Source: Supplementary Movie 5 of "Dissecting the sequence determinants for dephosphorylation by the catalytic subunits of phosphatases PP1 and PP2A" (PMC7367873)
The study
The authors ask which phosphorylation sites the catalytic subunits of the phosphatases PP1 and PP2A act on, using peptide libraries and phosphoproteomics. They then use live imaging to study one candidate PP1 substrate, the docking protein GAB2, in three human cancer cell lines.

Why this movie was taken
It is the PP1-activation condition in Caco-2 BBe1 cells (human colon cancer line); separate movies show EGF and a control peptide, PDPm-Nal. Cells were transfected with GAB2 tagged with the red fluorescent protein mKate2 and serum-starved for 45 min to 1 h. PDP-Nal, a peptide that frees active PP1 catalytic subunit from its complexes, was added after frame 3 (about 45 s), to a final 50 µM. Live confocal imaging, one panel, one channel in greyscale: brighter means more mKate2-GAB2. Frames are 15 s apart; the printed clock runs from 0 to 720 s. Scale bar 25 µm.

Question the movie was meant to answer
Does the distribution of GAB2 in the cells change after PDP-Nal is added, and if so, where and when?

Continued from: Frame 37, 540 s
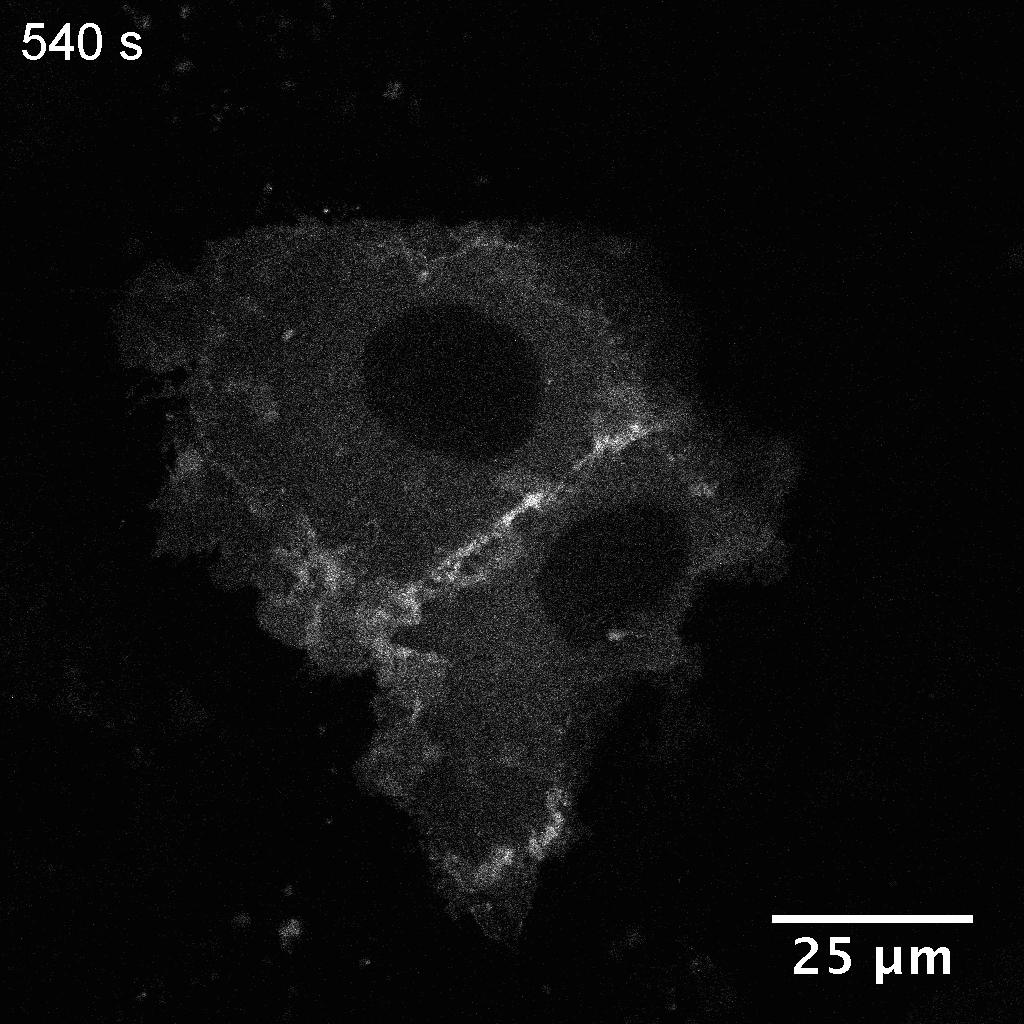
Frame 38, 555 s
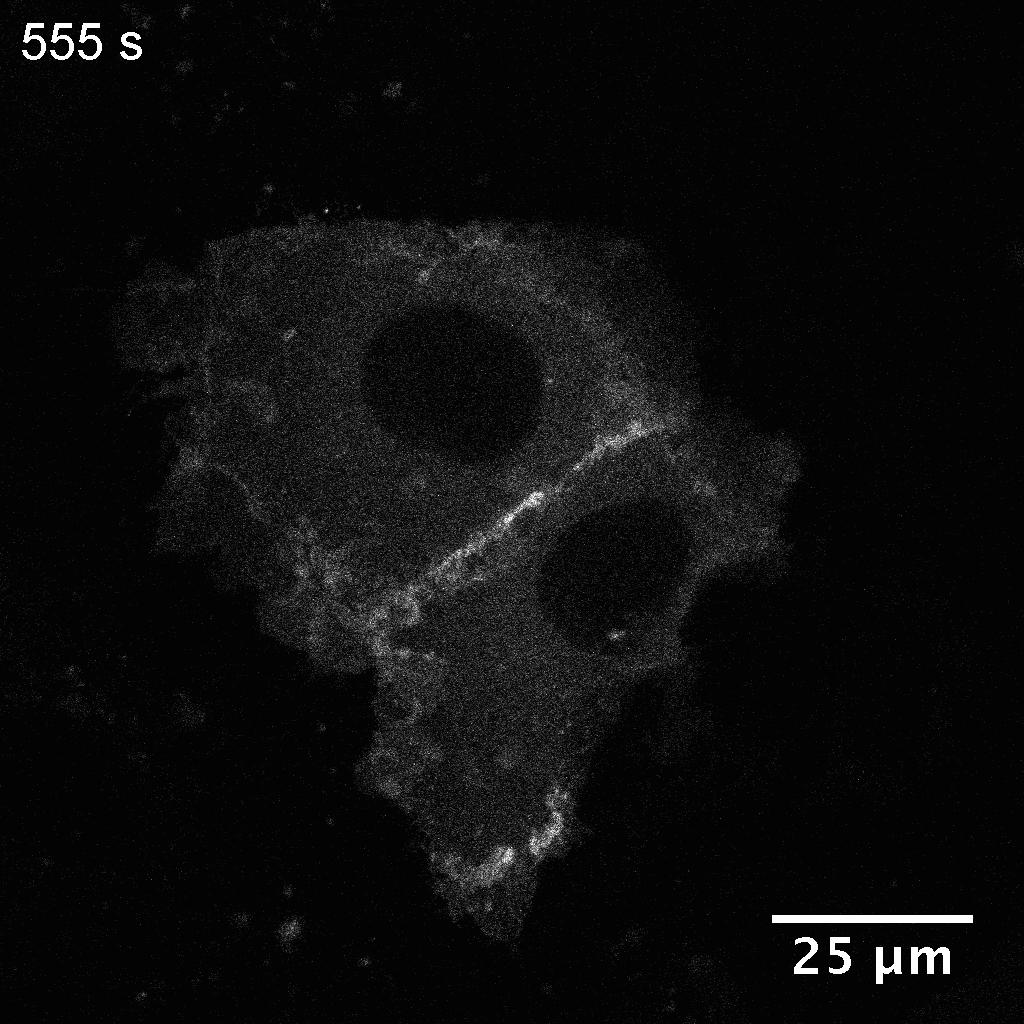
GAB2 continues its gradual transfer to membrane, which is plain again once the optical section returns to about its earlier level. The nuclear regions, the lobes and the folded mesh beside the contact all fall back, so the brightening at 540 s was a change of view and not a gain and loss of GAB2. The mesh does not disappear: its strands remain about as strong as at 525 s. The fine line inside the upper cell's side lobe and the lower cell's edge beside its nucleus are crisp, and a clearer arc of GAB2 runs toward the contact.

Compared with 525 s, the two frames that share a similar plane show real change. The cytosol is dimmer by about 6 to 10% within 30 s, the contact line's middle stretch is slightly brighter and looks thinner, and the band near the lower cell's tapered end and the lower cell's thin side lobe are brighter. Small loops along the lower cell's margin near the notch are probably ruffles or membrane folds. Both nuclei still exclude GAB2. Sustained recruitment remains compatible with PP1 relieving 14-3-3 restraint, though that step is unseen.

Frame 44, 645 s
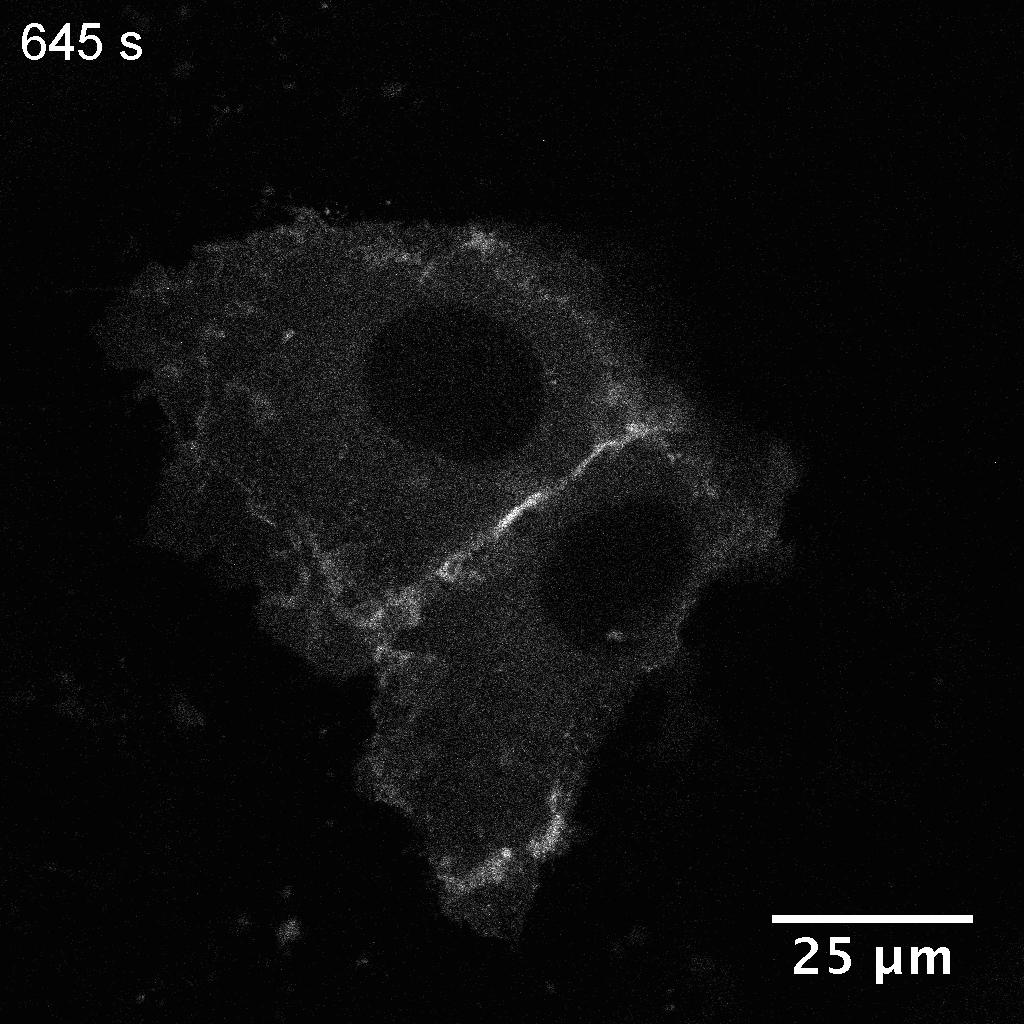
GAB2 is being held at the contact while the cytosol's loss slows and the upper cell spreads. The cytosolic decline flattens from about 585 to 600 s, as expected if binding and release are approaching balance. The line's middle segment stays brightest, and the stretch toward the far end becomes smoother and more continuous from about 600 s. Nearer the notch, the beaded line thins out, and at about 600 to 615 s GAB2 outlines a small ring, roughly 2 to 3 µm across, that lasts to 645 s. The ring could be a membrane fold, a reopened intercellular pocket or a macropinosome; no uptake is visible.

The upper cell pushes its side lobes outward by about 2.5 µm in these 90 s. This protrusion could follow from PI3K signalling around recruited GAB2, from PP1 acting on actin regulators, or from ordinary motility. The lower cell's tapered-end band persists, as do faint loops along its margin near the notch. At 645 s patches along the upper cell's outer margin look stronger and the lower cell's lobe weaker, but one nuclear region brightens in the same step, so focus is the likelier cause.

Lasting enrichment about ten minutes after PDP-Nal suggests continued retention, probably with ongoing exchange, and remains compatible with PP1 relieving 14-3-3 restraint. A sizeable cytosolic pool remains, and both nuclei exclude GAB2.

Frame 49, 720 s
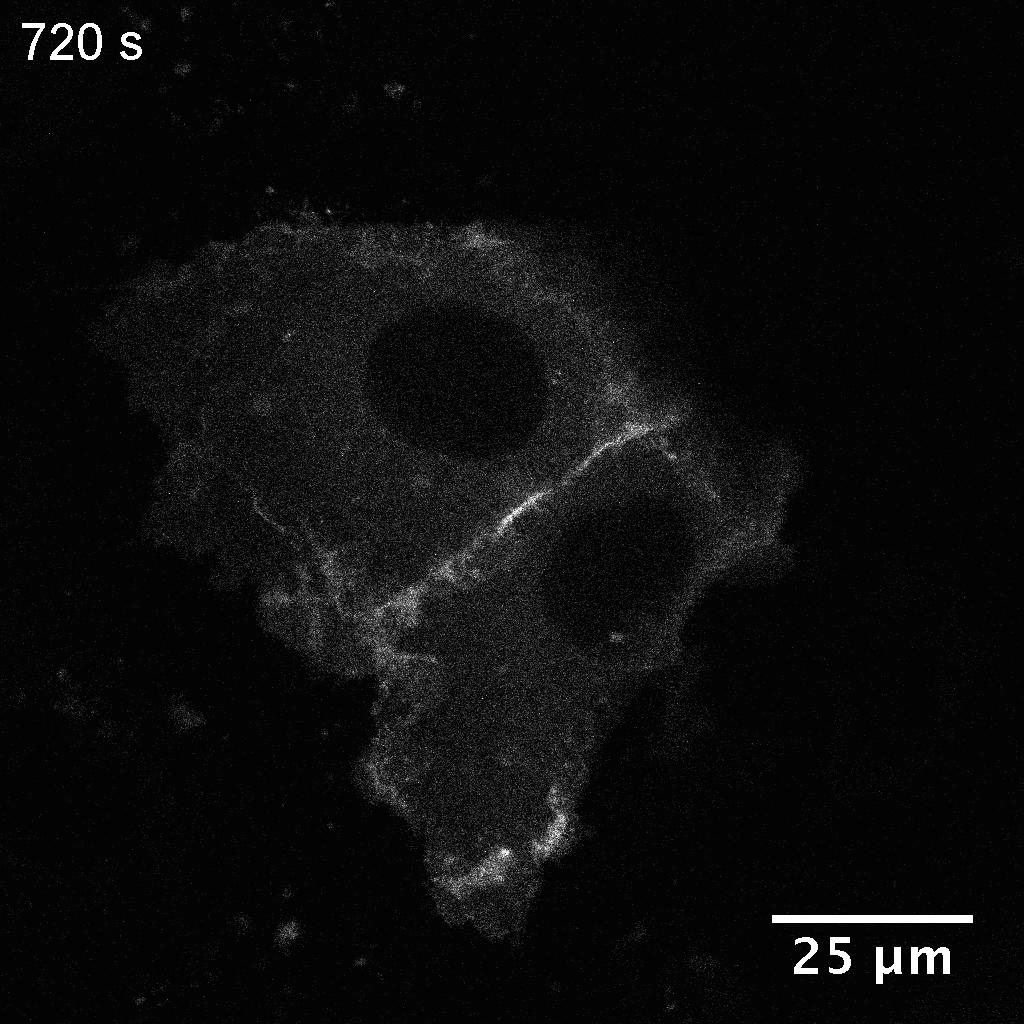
GAB2 appears to have settled into a sustained, uneven membrane distribution by the end of the movie, about eleven minutes after PDP-Nal. The contact line persists along its length and no longer builds; its middle segment looks slightly weaker by 705 to 720 s. The band near the lower cell's tapered end holds too, as do weaker lines along the edge of the lower cell's thin lobes and near the upper cell's lower margin, so retention is not confined to the contact. The upper cell's lobes stop advancing and stay spread.

The small ring at the contact is distinct at 675 s, then loses its outline and becomes patches against the line by 705 to 720 s. It never visibly moves inward, which favours a membrane fold or closing intercellular pocket over a macropinosome.

The cytosol keeps about half its starting brightness, so recruitment is partial, and GAB2 stays out of both nuclei. The delayed onset and persistence fit PP1 relieving 14-3-3 restraint. In the matching PDPm-Nal movie of these cells, the cytosol stays within about 15% of its start and no lasting membrane line forms, which argues against bleaching or handling and supports an effect of active PP1, direct or indirect.

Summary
GAB2 is a docking protein that helps connect activated receptors to PI3K and SHP2. From other work, 14-3-3 bound to phosphorylated S210 and T391 disrupts its binding to GRB2 (PMC4812247, PMC3640961). PP1 freed by PDP-Nal could remove those phosphates, letting GRB2 or PIP3 hold GAB2 at the membrane; none of these steps is visible here.

At 0 s both starved cells hold GAB2 mainly in the cytosol, outside the nuclei. An early contact patch was already rising before the peptide and is not evidence for PP1. From about 135 s GAB2 gathers near the lower cell's tapered end, and by about 225 s as beads along the contact. By 450 s the contact line is almost continuous. Between about 465 and 585 s the shift accelerates: membrane sites strengthen while each cell's cytosol loses roughly 30 to 40% of its brightness, as expected of translocation. Weaker lines at some other margins follow. The contact and tapered-end enrichments last to 720 s, when the cytosol keeps about half its starting brightness and both nuclei largely exclude GAB2.

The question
Yes, GAB2's distribution changes: part of it shifts from cytosol to the cell contact and selected cortical sites, especially near the lower cell's tapered end. The change starts about 90 s after PDP-Nal, is convincing by 225 to 270 s, nearly continuous along the contact at 450 s, strong by 525 to 555 s and sustained to 720 s. Comparing 0, 270, 450, 555 and 720 s shows it. Brief changes at 300, 420, 540 and 645 s are focus excursions and should not be counted as responses.

The matching PDPm-Nal movie shows no such shift and a nearly stable cytosol, so bleaching or handling is unlikely to explain it. In the matching EGF movie the cytosol starts to fall within about 30 s and a rim forms around nearly the whole cell, so the PP1 response is slower and less even. The movie answers where and when clearly for these two cells. It cannot tell direct dephosphorylation of GAB2 from an indirect route: PDPs also cause PP1-dependent calcium oscillations within five minutes in other cells (PMC10882499). More cells are needed.

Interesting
The response is polarized and has two phases: slow gathering at the contact and tapered end, then abrupt acceleration from about 465 s. Local PIP3, receptors or junctional partners could select the sites, and GAB2-PI3K-PIP3 feedback could drive the acceleration. The pattern is clear, its cause uncertain. Normalize GAB2 to a membrane marker, image PIP3 and calcium, and compare PI3K inhibition with PH-domain, GRB2-binding and S210A/T391A mutants.

The intercellular gaps narrow or close as GAB2 accumulates; the larger one began narrowing before the peptide and closes further from about 300 s, before the main cytosolic loss. Freed PP1 might alter junctional tension or adhesion, with GAB2 following rather than driving closure, or the closure may be independent. Z-stacks with E-cadherin and myosin markers, with and without GAB2, would test the order.

The upper cell's side lobes reach roughly 5 µm farther out by 720 s, mostly between about 555 and 660 s, after the rapid phase of recruitment, while the lower cell's tip becomes blunter. The order fits protrusion downstream of PI3K signalling, but PP1 acting on actin regulators or ordinary motility could do the same. The shape change is clear, its cause is not. Track edges with an actin marker under PDP-Nal and PDPm-Nal.

